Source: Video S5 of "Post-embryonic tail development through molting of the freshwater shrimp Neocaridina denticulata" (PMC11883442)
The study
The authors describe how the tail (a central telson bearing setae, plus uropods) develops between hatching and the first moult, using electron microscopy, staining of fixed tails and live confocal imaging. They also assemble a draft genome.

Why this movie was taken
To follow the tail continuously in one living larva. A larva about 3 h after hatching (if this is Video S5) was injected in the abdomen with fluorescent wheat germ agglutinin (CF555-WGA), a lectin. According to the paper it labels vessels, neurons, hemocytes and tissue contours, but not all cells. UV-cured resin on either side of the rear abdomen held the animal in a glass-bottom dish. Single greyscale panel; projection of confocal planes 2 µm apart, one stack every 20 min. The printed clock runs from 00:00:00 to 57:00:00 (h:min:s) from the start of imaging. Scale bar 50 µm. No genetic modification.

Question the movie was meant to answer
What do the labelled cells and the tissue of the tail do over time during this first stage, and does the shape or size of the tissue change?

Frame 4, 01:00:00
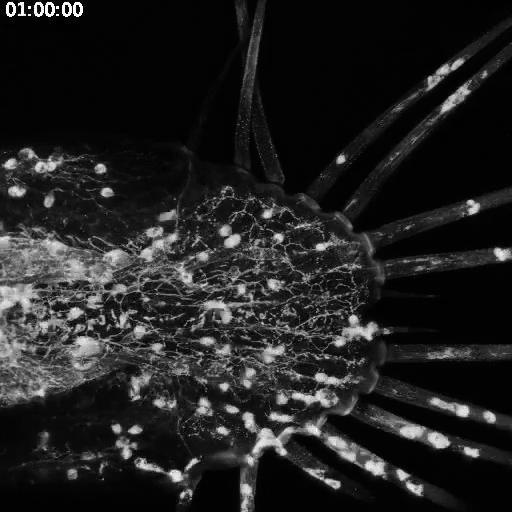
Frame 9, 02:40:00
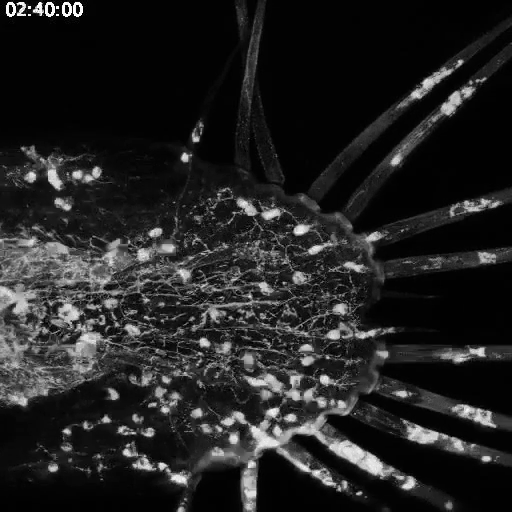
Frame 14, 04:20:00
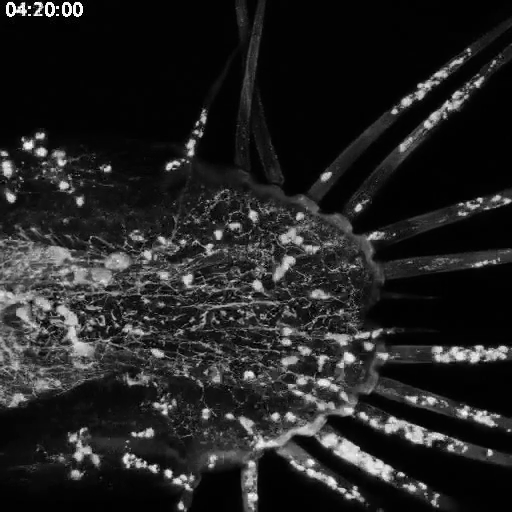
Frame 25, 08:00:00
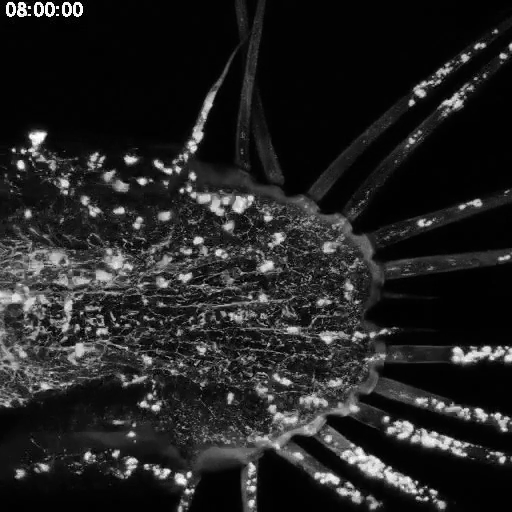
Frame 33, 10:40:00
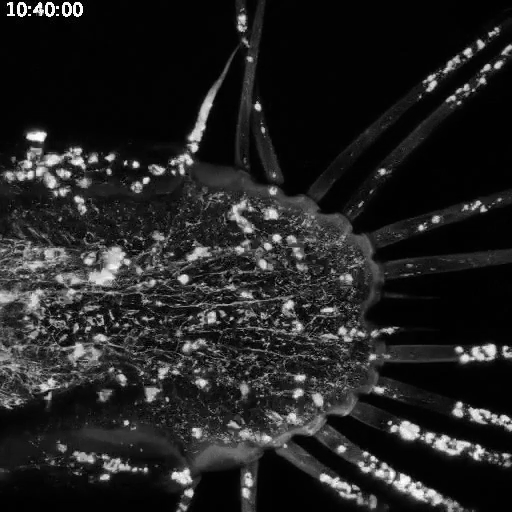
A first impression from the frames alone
Cells that entered setae in the first hours are on the shed side of the epidermis at the moult. Seen: setae fill between 1 and 8 h, long before the main retraction. Columns persist in the same shafts with turnover, cells still shift within them after the tissue border has drawn back, and packed columns remain in the cuticle when the telson tissue leaves at 56:20. Inference: if the shafts were lined by epidermis when cells entered, the retreating tissue should have carried the cells inward or closed behind them. Either the shafts were already open to a space outside the epidermis soon after hatching, or the epidermis withdrew past the cells and stranded them. This would make setae a route for losing hemocytes at a moult, possibly enhanced by injection or WGA. Individual cells cannot be followed for the whole period.

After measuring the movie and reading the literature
Blood-like cells left in shed shrimp bristles
In one newly hatched shrimp, cells that look like blood cells crowded into the hollow tail bristles within hours, and 9 of the 12 large bristles in view still held cells or their remains in the shed skin two days later, although whether these were the same cells is not shown.

Two things remain untested. No cell was followed from entry to the shed cuticle, and a projection cannot show on which side of the epidermis a cell lies. The idea that early entrants are the shed cells is therefore inference, and some evidence goes against it.

What is seen is this. In the first animal, bright bodies were already in most measured setae at the first frame, and the bright fraction rose over the next four hours in 8 of 9 shafts. The thin seta at the telson-uropod junction filled from empty between about 2 h 20 and 8 h. The contents moved outward and back. After the moult, 9 of 12 large shafts in view held contents, as did the thin seta and both median spines. Three of 12 were empty, and one of those had been packed at 8 h. Cells thus can leave a seta, or pass out of view.

Life until the moult is shown for some shafts only. In A, E and F the contents rearranged strongly until 56:00 and stopped after it; H and I moved less, and in C, D and the thin seta the contents were already still. Area jumped beyond earlier fluctuation at 56:20 in 5 of 8 usable shafts, and margin cells became spheres.

The first reader's two readings were an open shaft from hatching, or an epidermis that withdrew past the cells. Fixed larvae favour the second: stained cores in setae at 1 and 15 h after hatching, and scattered spots in shafts at 35 h. But actin strands still enter setae at 30 h. I first thought that passages through the proximal shaft ended; with re-fitted axes they fall from 0.79 to 0.12 of frames, then rise to 0.35, with one shaft never emptying. That does not prove closure.

The second animal shows mass filling in none of its movie: two setae hold bright bodies at the start and two at the end. It was injected later, at about 10 h. Its thin seta is plugged too, so that clot-like plug is the one feature present in both animals. Injury from injection, resin or handling remains a serious rival.

The source paper already reports, from this movie, hemocyte-like cells outside the epithelium that crawl and then burst at ecdysis, and the Parhyale paper notes motile cells in the same space. What is left as new is the timing and extent of setal filling in one restrained, injected larva.

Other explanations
1. Leak or migration through an injured or detached epidermis (about 35%). For: heaviest on one side of animal 1, nearly absent in animal 2; authors warn of injury and resin heat. Against: spots in setae of a fixed larva that appears uninjected (one panel, n = 1, possibly autofluorescence). 
2. Shafts open to an extra-epidermal space from hatching (about 10%). Against: stained cores at 1 and 15 hph. Not excluded, because a core need not seal the shaft. 
3. Debris or fragments, not cells (about 5% for A, E, F, H, I). Against: movement, then swelling. For C, D and the thin seta, contents were immobile before the moult and may already have been dead. 
4. The thin seta is a separate clot-like plug, in 2 of 2 animals; wound or pore untested.

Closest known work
Nearest: PMC11883442 (source, opened): same movie, same cells outside the epithelium, same swelling and death. Left as new: only when and in how many setae the cells appear, and that some shafts empty again. 
PMC5079749 (opened): in regenerating Parhyale legs, motile cells, probably phagocytes, appear transiently between exoskeleton and detaching epidermis (data not shown); no setae, no fate at moult. 
PMC12334163 (opened by keyword): epithelial detachment and retraction; no exuvial cells in the passages returned. 
PMC5671992 and PMC4634603 (abstracts only, not opened): moulting-fluid prophenoloxidase; hemocytes beneath hypodermis at ecdysis. 
Six searches found no report of hemocytes loading into setae and being shed; older moult-staging work is poorly covered.

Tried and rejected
My first claim that proximal transits all but cease: weakened when axes were re-fitted. Earlier twofold swelling figures from fixed axes: replaced by a check. I had swapped two files: mmc4 is 15 hph and mmc5 is 30 hph. Shaft G after about 33 h: axis lost in both analyses. Brightfield moult (mmc3): too coarse. Phalloidin wedges at setal bases at 30 hph as stranded cells: may be epidermal tips in other planes. Splice at 56:20: shaft positions are kept and Fig. S5 shows the same frames.

